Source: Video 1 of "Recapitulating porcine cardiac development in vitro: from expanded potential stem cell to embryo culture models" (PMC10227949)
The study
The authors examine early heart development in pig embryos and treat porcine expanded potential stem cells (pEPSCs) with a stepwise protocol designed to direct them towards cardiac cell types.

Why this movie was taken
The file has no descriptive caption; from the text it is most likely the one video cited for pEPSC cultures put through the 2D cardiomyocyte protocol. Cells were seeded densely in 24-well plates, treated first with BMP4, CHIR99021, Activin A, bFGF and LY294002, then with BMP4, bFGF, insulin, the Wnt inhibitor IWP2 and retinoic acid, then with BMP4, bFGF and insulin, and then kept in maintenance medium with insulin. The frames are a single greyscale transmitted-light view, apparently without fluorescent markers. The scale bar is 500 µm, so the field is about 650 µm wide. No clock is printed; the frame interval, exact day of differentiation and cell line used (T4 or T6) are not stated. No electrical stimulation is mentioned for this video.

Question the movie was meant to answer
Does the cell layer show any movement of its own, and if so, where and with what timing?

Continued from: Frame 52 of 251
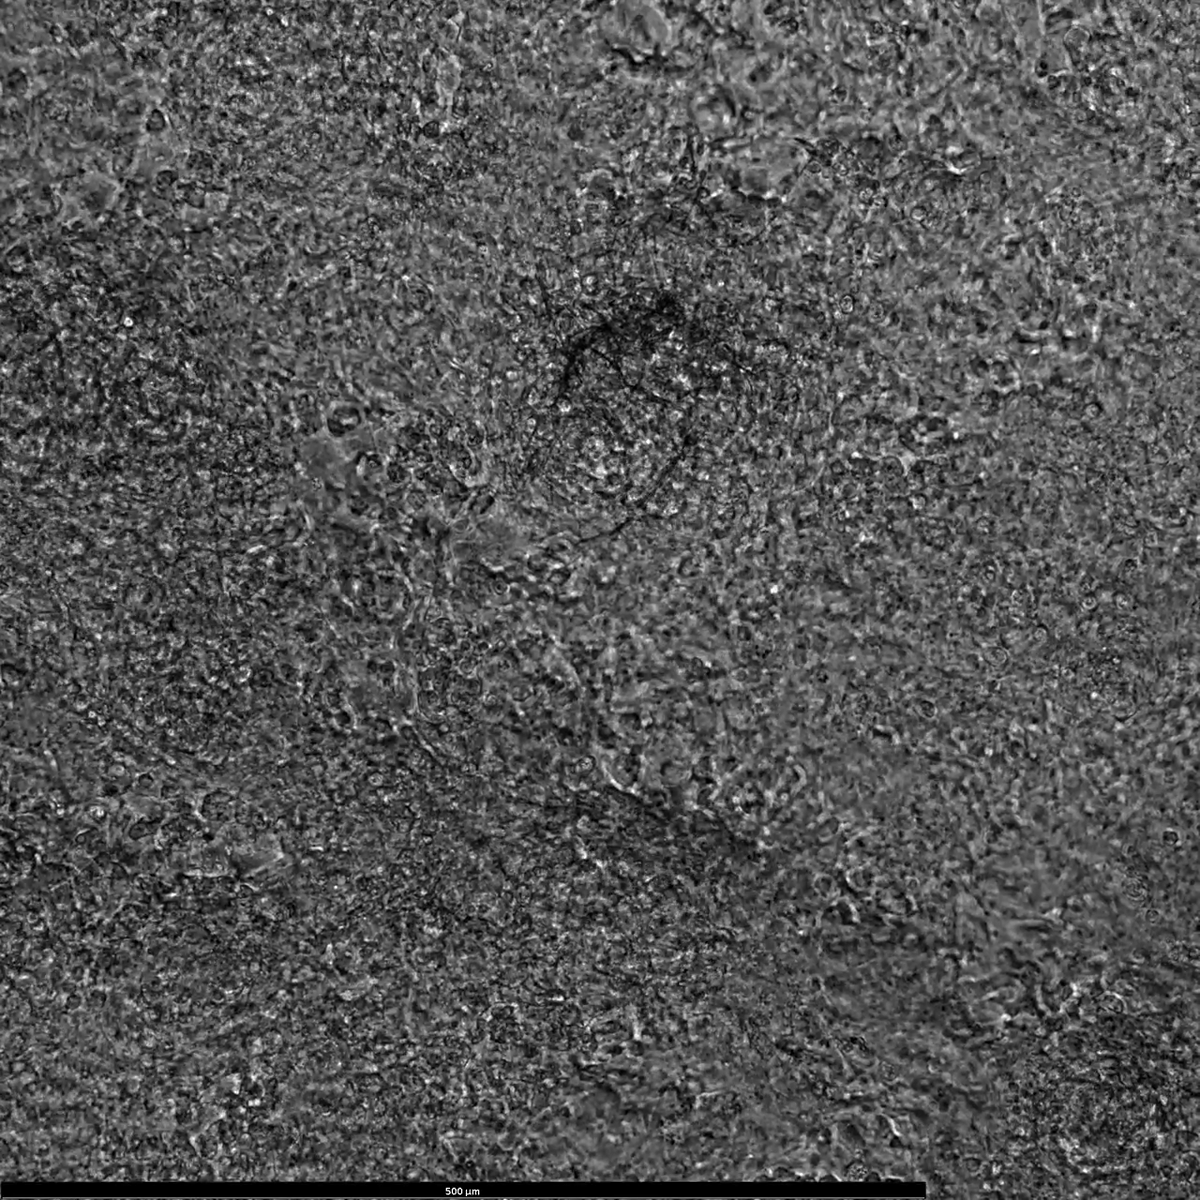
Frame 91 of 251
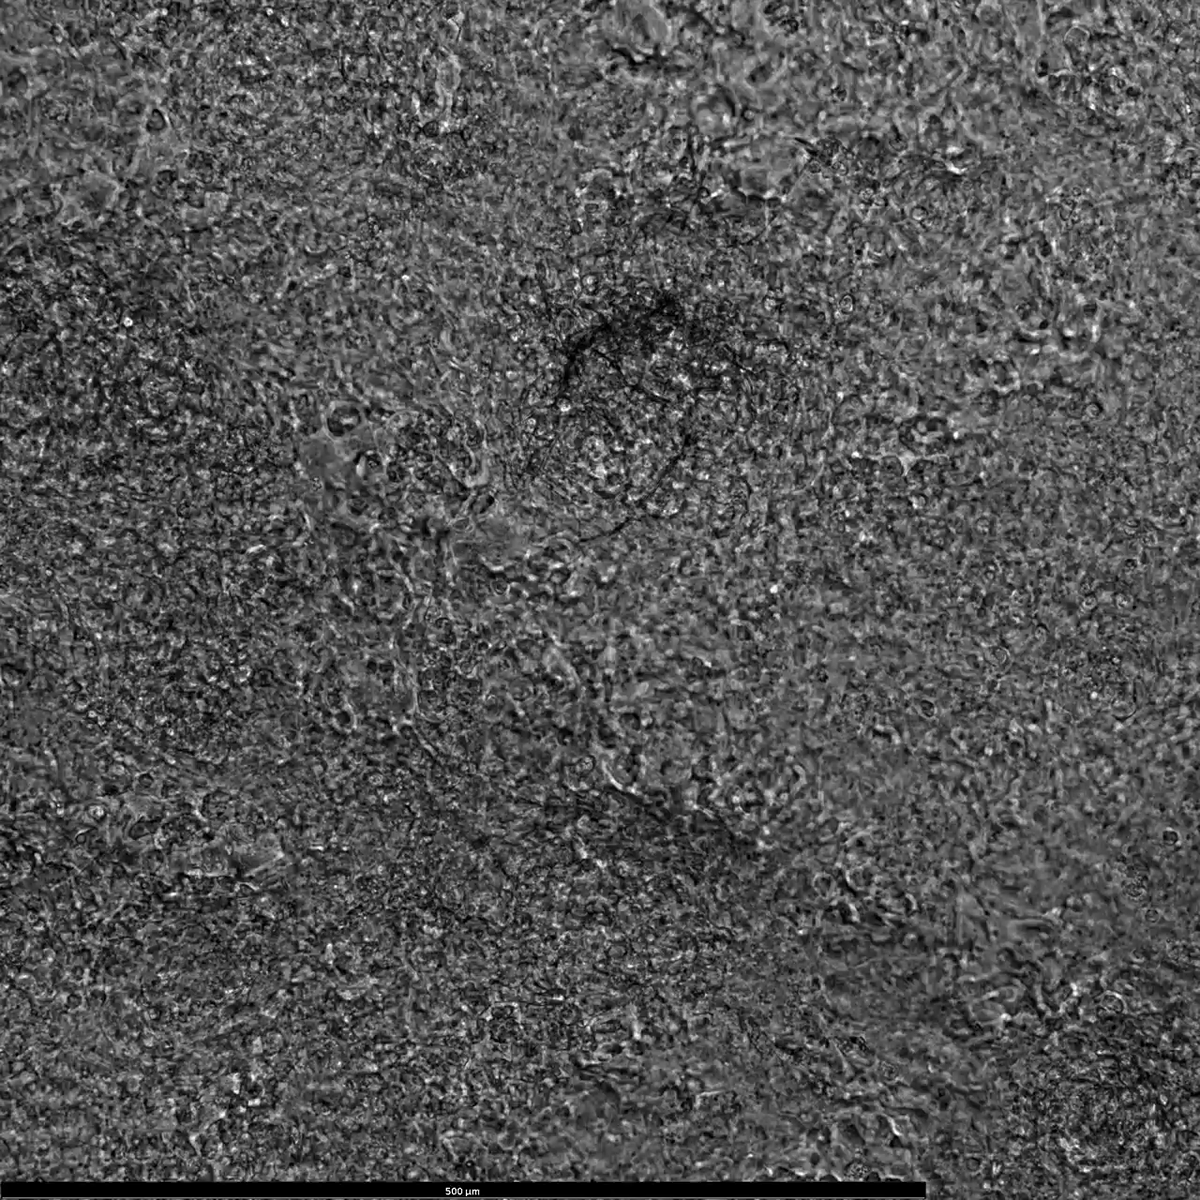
The sheet keeps twitching at the same sites with undiminished strength. Seven more beats fall in frames 54, 60, 66, 71, 77, 83 and 89, so the rhythm stays at one beat per 5.8 frames. In the last, the refractile body rests until frame 88, is carried about 3 µm in frame 89 and is back by frame 90, while the cells below the ridge move about 2.1 µm and the flat cells 0.7–1.5 µm with it. By frame 91 every region is at rest. Apart from a uniform shift of about 0.35 µm, the resting layout matches the start to within about 0.2 µm, so repeated contractions have stored little strain.

Such repetition without described pacing points to an intrinsic pacemaker. In human stem-cell-derived cardiomyocytes, the funny current is thought to be one of the main contributors to spontaneous beating [PMC3477113]; calcium release and extrusion through the sodium–calcium exchanger may add to it. Similar amplitude suggests calcium stores refill between beats. The twitch is too brief at this frame rate to show where excitation starts or whether gap junctions spread it.

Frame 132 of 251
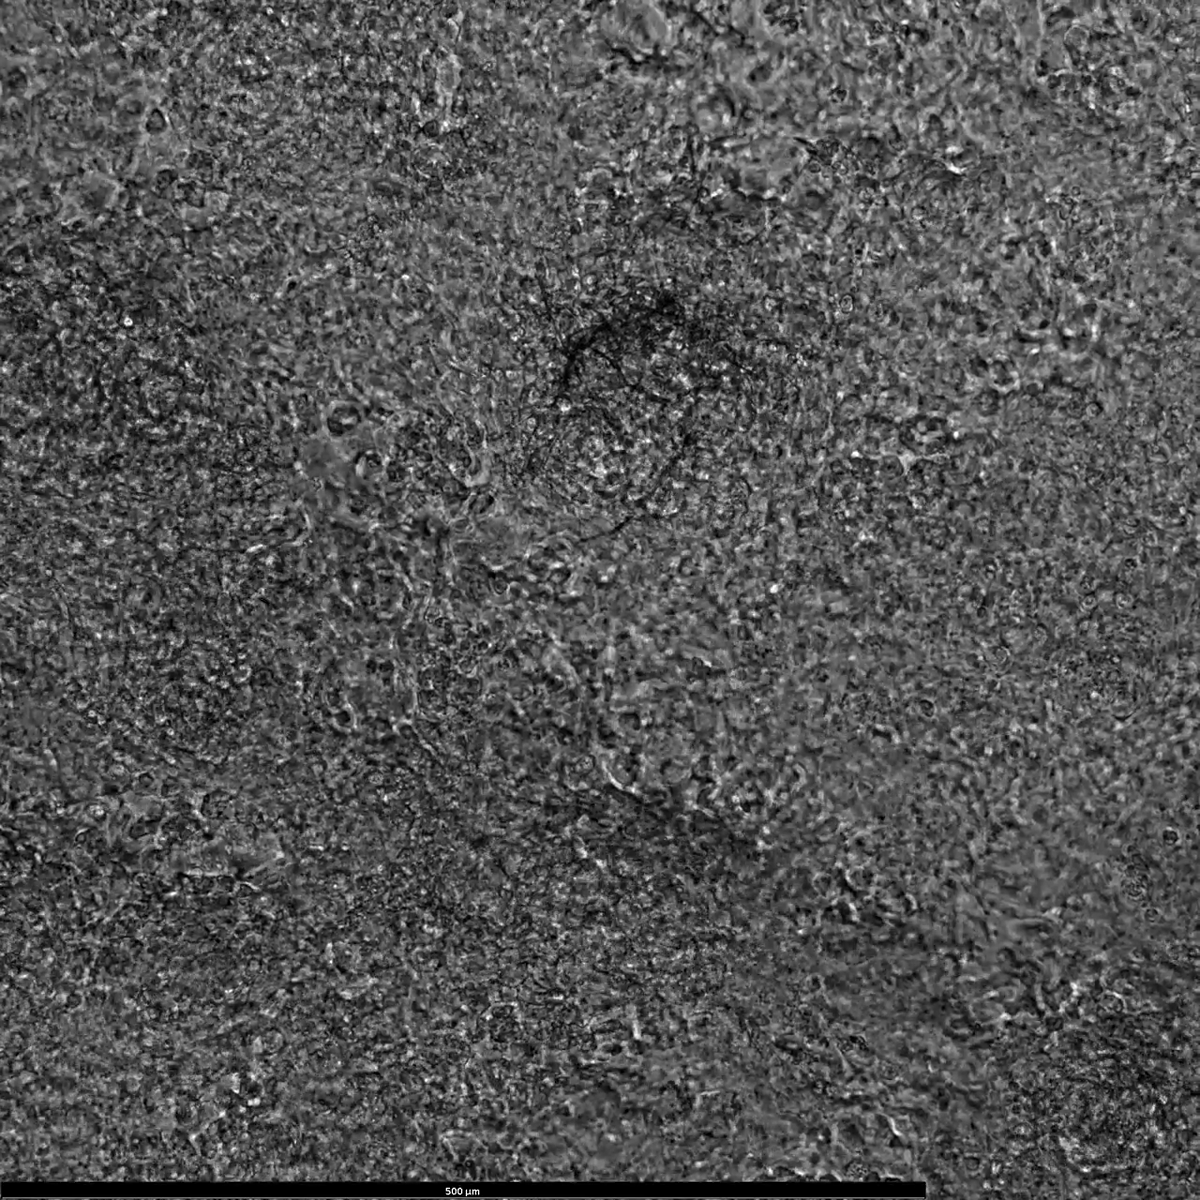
The sheet has passed through seven more beats, in frames 94–95, 100, 106, 112, 118, 123–124 and 129, without visible run-down or remodelling. In frame 129 the whole pattern recurs: the refractile body is carried about 3 µm, cells below the oblique ridge move about 2.6 µm toward one another, the flat cells are tugged about 0.7–1.3 µm and the arc about 0.8 µm. About two-thirds of the shift has gone by frame 130, and the sheet is at rest by frame 132. Crowded cells and ridge cells therefore shorten on the same beat, nearly 400 µm apart, rather than taking turns.

The pace remains one beat per 5.8 frames. Such steadiness suggests that calcium cycling and ATP supply are keeping up with demand, while cadherin junctions and matrix adhesions probably hold cells in register as they stretch. Resting positions have shifted together by only about half a micrometre since the start, with little change in spacing. Because the tissue just below the ridge loses area while its surroundings do not, cells there are probably contracting and not merely being pulled.

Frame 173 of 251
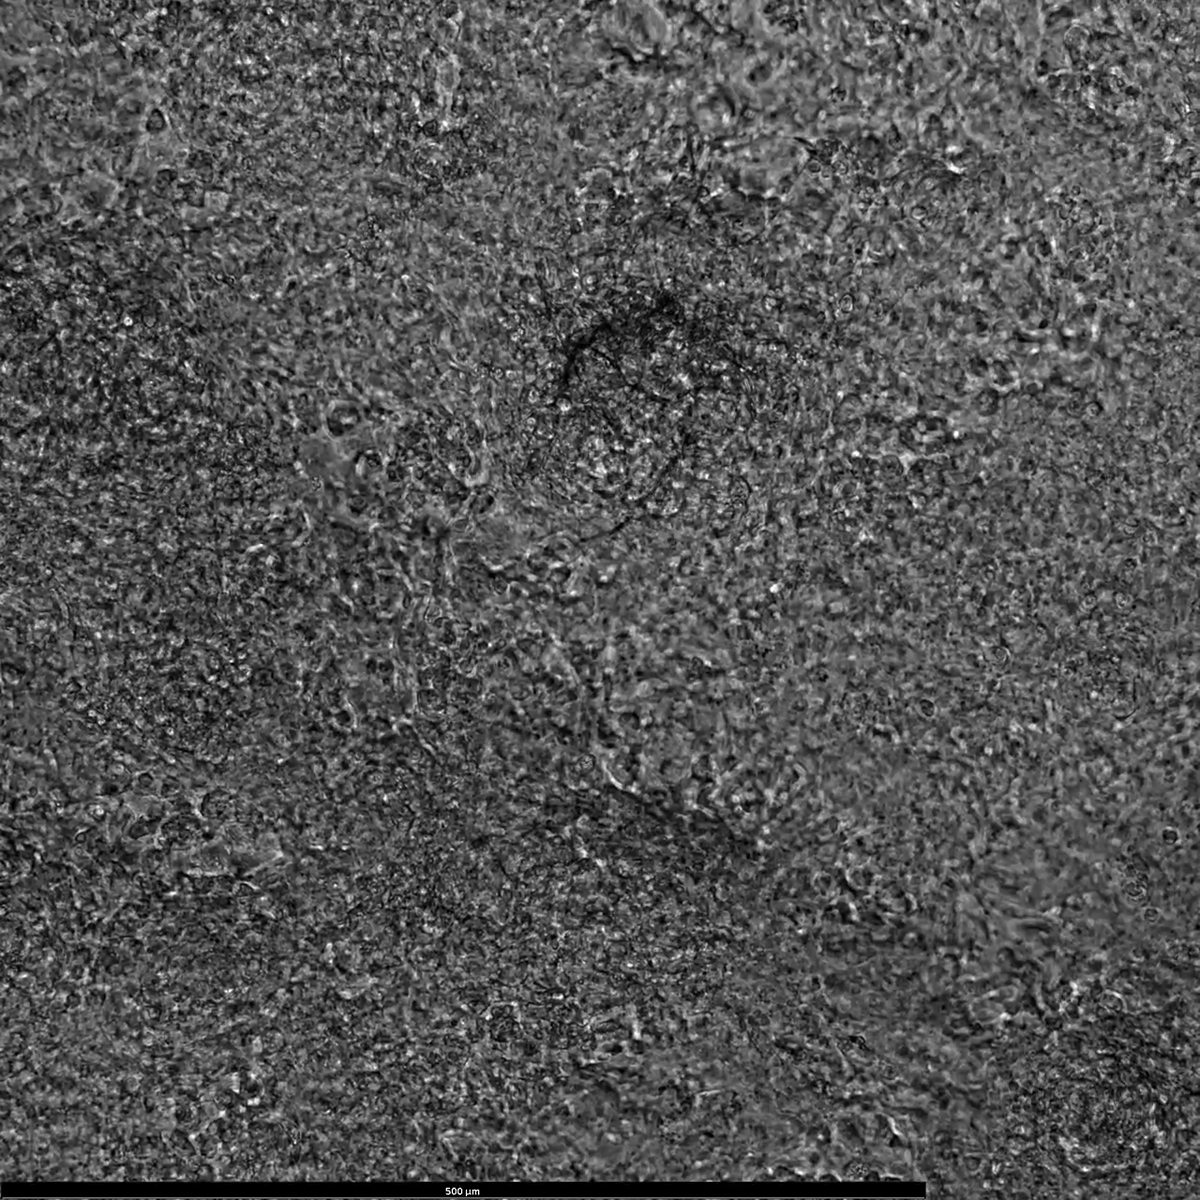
The sheet is still beating at full strength. Seven more twitches fall in frames 135, 141, 147, 152–153, 158, 164 and 170. In the last, the refractile body rests through frames 167 to 169, is carried about 3.3 µm in frame 170, is back by frame 171 and rests to frame 173. The cells below the ridge move 2.7 µm on the same beat, while the flat cells, arc and ridge are tugged roughly 1 µm and then return, so they are not fully anchored but yield less than the shortening areas.

This argues against fatigue. The twitches in frames 147 and 152–153 look smaller, but their peaks fell between frames; beats caught near the peak are as large as those at the start. The interval holds at 5.8 frames per cycle.

If these are cardiomyocytes, pacemaker currents and calcium release probably remain steadily coupled, with calcium reuptake and extrusion completed between beats. The contraction still finishes too quickly to reveal its origin or spread: the shortening areas all move in the same frame.

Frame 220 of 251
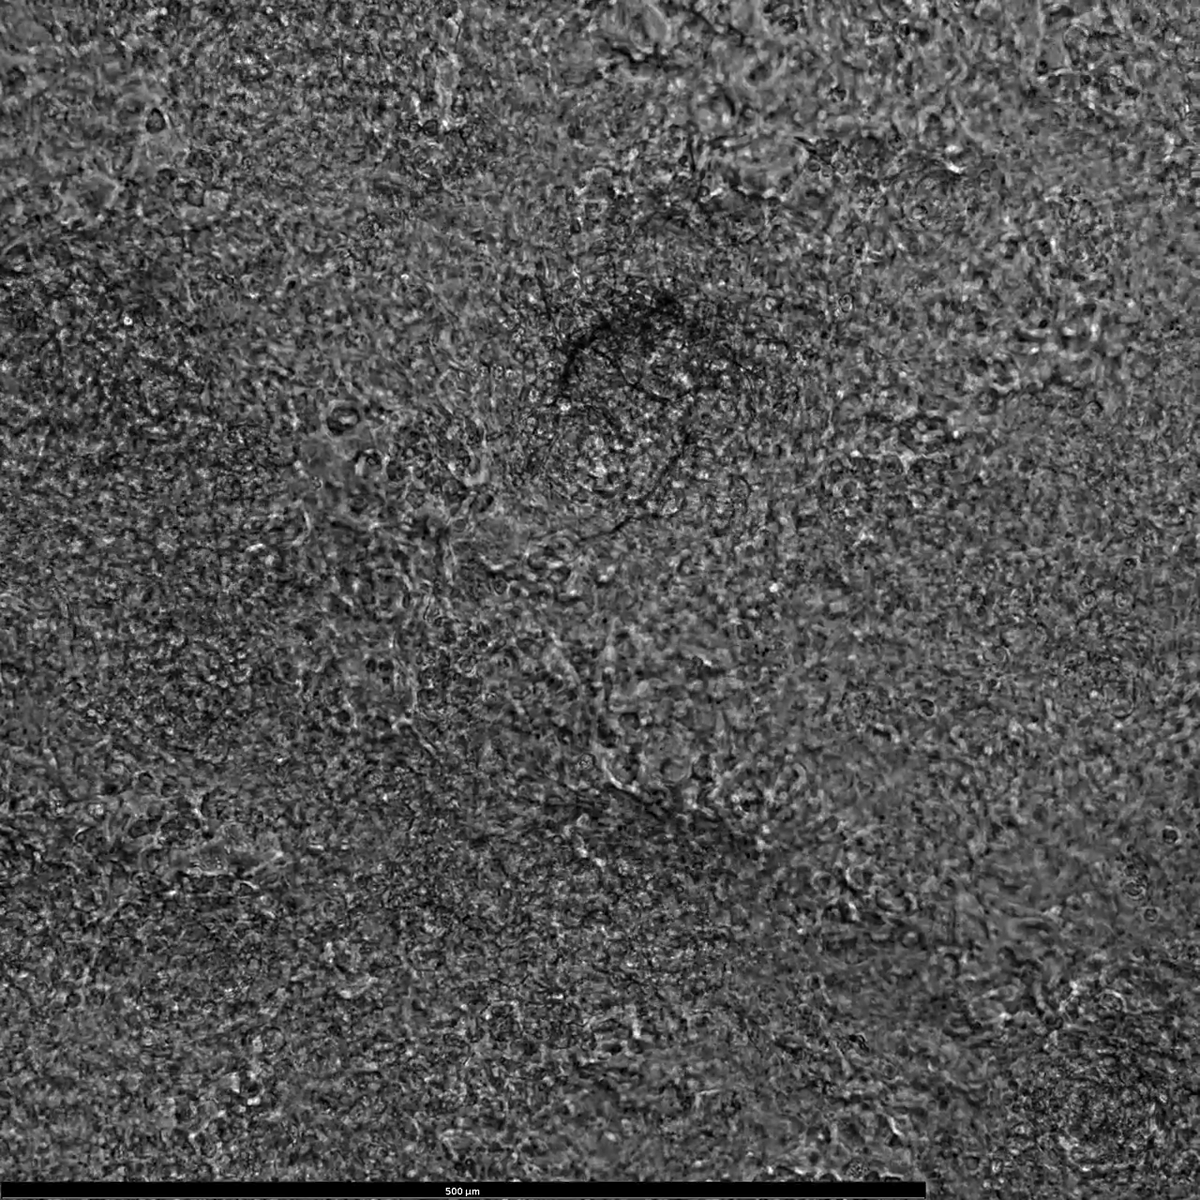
The sheet beats eight more times, in frames 176, 181–182, 187, 193, 199, 205, 211 and 216, and rests as the interval ends. In frame 216 the crowded cells and the ridge cells again shorten together: the refractile body is carried about 2.9 µm and cells below the ridge about 2.6 µm, with the flat cells and arc tugged about 1 µm. The sheet is partly recovered in frame 217, at rest by frame 218, and still through frame 220.

The pace remains 5.8 frames per cycle, as expected if one stable pacemaker, or several tightly coupled ones, drives every site. The direction and relative size of movement repeat almost exactly from beat to beat, so the same cells probably do the shortening each time.

The arc, ridge and flat cells keep their spacing at rest. The whole field has moved by just under 1 µm since the start, with most regions within 0.2–0.3 µm of their expected place. This shared shift is probably slow stage or sheet drift, so repeated pulling has not visibly torn or crept the layer.

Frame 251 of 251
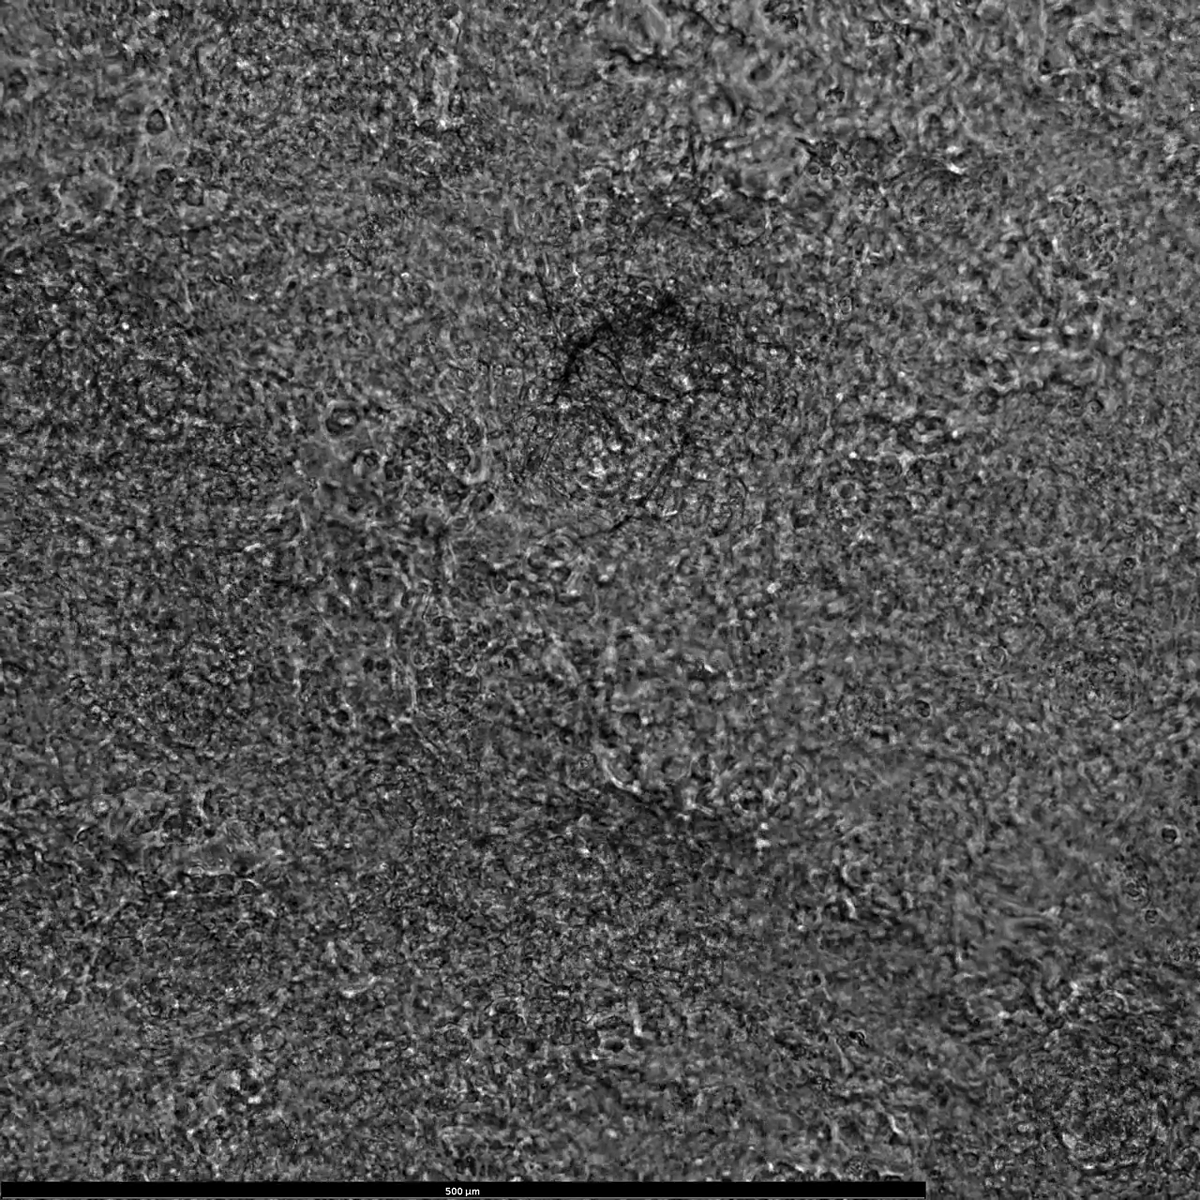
The sheet is caught in another contraction as the movie ends. It has twitched in frames 222, 228, 234, 240 and 245–246, rests from frame 247 to 250, and in frame 251 moves again in the usual pattern: the refractile body is carried about 3 µm, cells below the ridge about 2.6 µm, and the flat cells and arc about 1 µm. The twitch in frames 245–246 is split between two frames, so it looks weaker in each. Recoil from frame 251 is not recorded, but the movement matches the earlier beats too closely to be compression blur.

This is the 44th twitch, 249 frames after the first, giving 43 cycles of about 5.8 frames. None was skipped and no extra one intervened.

Overall, several areas of the sheet shorten together and repeatedly without visible run-down, as expected of cardiomyocytes with an intrinsic pacemaker and reliable calcium cycling. The movie does not establish cardiac identity, atrial type, the site of excitation or a rate per minute.

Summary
The sheet behaves like a continuous cell layer in which several groups of cells shorten together, pull on their neighbours and spring back. If they are cardiomyocytes, a pacemaker depolarises them, calcium lets myosin shorten the sarcomeres, and calcium clearance allows elastic recoil. The layer twitches 44 times, from frame 2 to frame 251, once every 5.8 frames, with no beat missed. At each twitch most of the field moves by more than 0.5 µm, typically 1.2 µm. The largest pulls reach 3–4 µm: among the crowded cells beyond the flat cells, just below the oblique ridge, and at a corner of the field, where tissue is drawn outward, probably by contracting cells beyond the view. A third area of shortening lies beside the arc. Shortening areas lose about 4–6% of their area. A twitch takes about one to one and a half frames, and rest fills most of the cycle.

Strength does not decline. Twitches that look weak, such as those in frames 19–20 or 245–246, fell between two frames. Resting positions drift together by about 1.1 µm over the movie, with roughly 0.2 µm of other change, so beating leaves little lasting rearrangement.

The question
Yes, for movement, place and rhythm in frames. The layer moves repeatedly without described pacing. Frames 47–50, 88–90, 128–130, 169–171 and 215–217 each show rest, displacement and return, in the crowded cells and below the ridge on the same beat. The kymograph, taken through crowded cells near one edge of the field, shows the same deflections throughout. Opposing movements that converge on separate areas rule out stage movement or refocusing as the cause. Origin and spread are unresolved, because all areas move within a small fraction of a frame of each other and pulled cells can look contractile. Beats per minute need the frame interval, which must also be short enough to exclude undersampling of a faster rhythm. Cardiac identity needs markers.

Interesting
First, the rhythm stays regular for 43 cycles, with twitches within about 0.2 frame of a fixed beat, close to the limit of the sampling. This could mean one dominant pacemaker captures the beating cells. I am confident of the regularity, but not of its source. Faster voltage or calcium imaging, with If-channel or sodium–calcium exchanger blockers, would test it.

Second, the crowded cells and the ridge cells, nearly 400 µm apart, contract on the same beat. Each area shrinks while the layer between them is slightly stretched, so they are probably separate contracting groups sharing excitation through gap junctions, and not one group towing the other. My confidence is high for the shared timing and moderate for the coupling. Calcium imaging with contraction blocked by blebbistatin would test whether excitation is shared, and a gap-junction blocker would test coupling.

Third, the flat cells and arc move only about 1 µm, and one region on the far side of the arc about 0.5 µm or less, while nearby areas are carried 2–3 µm. The quieter areas may be stiffer, better anchored or non-muscle cells, or may simply lie between balanced pulls. The difference in motion is secure, its cause a guess. Staining the same field for troponin T, sarcomeric α-actinin, vimentin and fibronectin, plus traction microscopy, would test this.

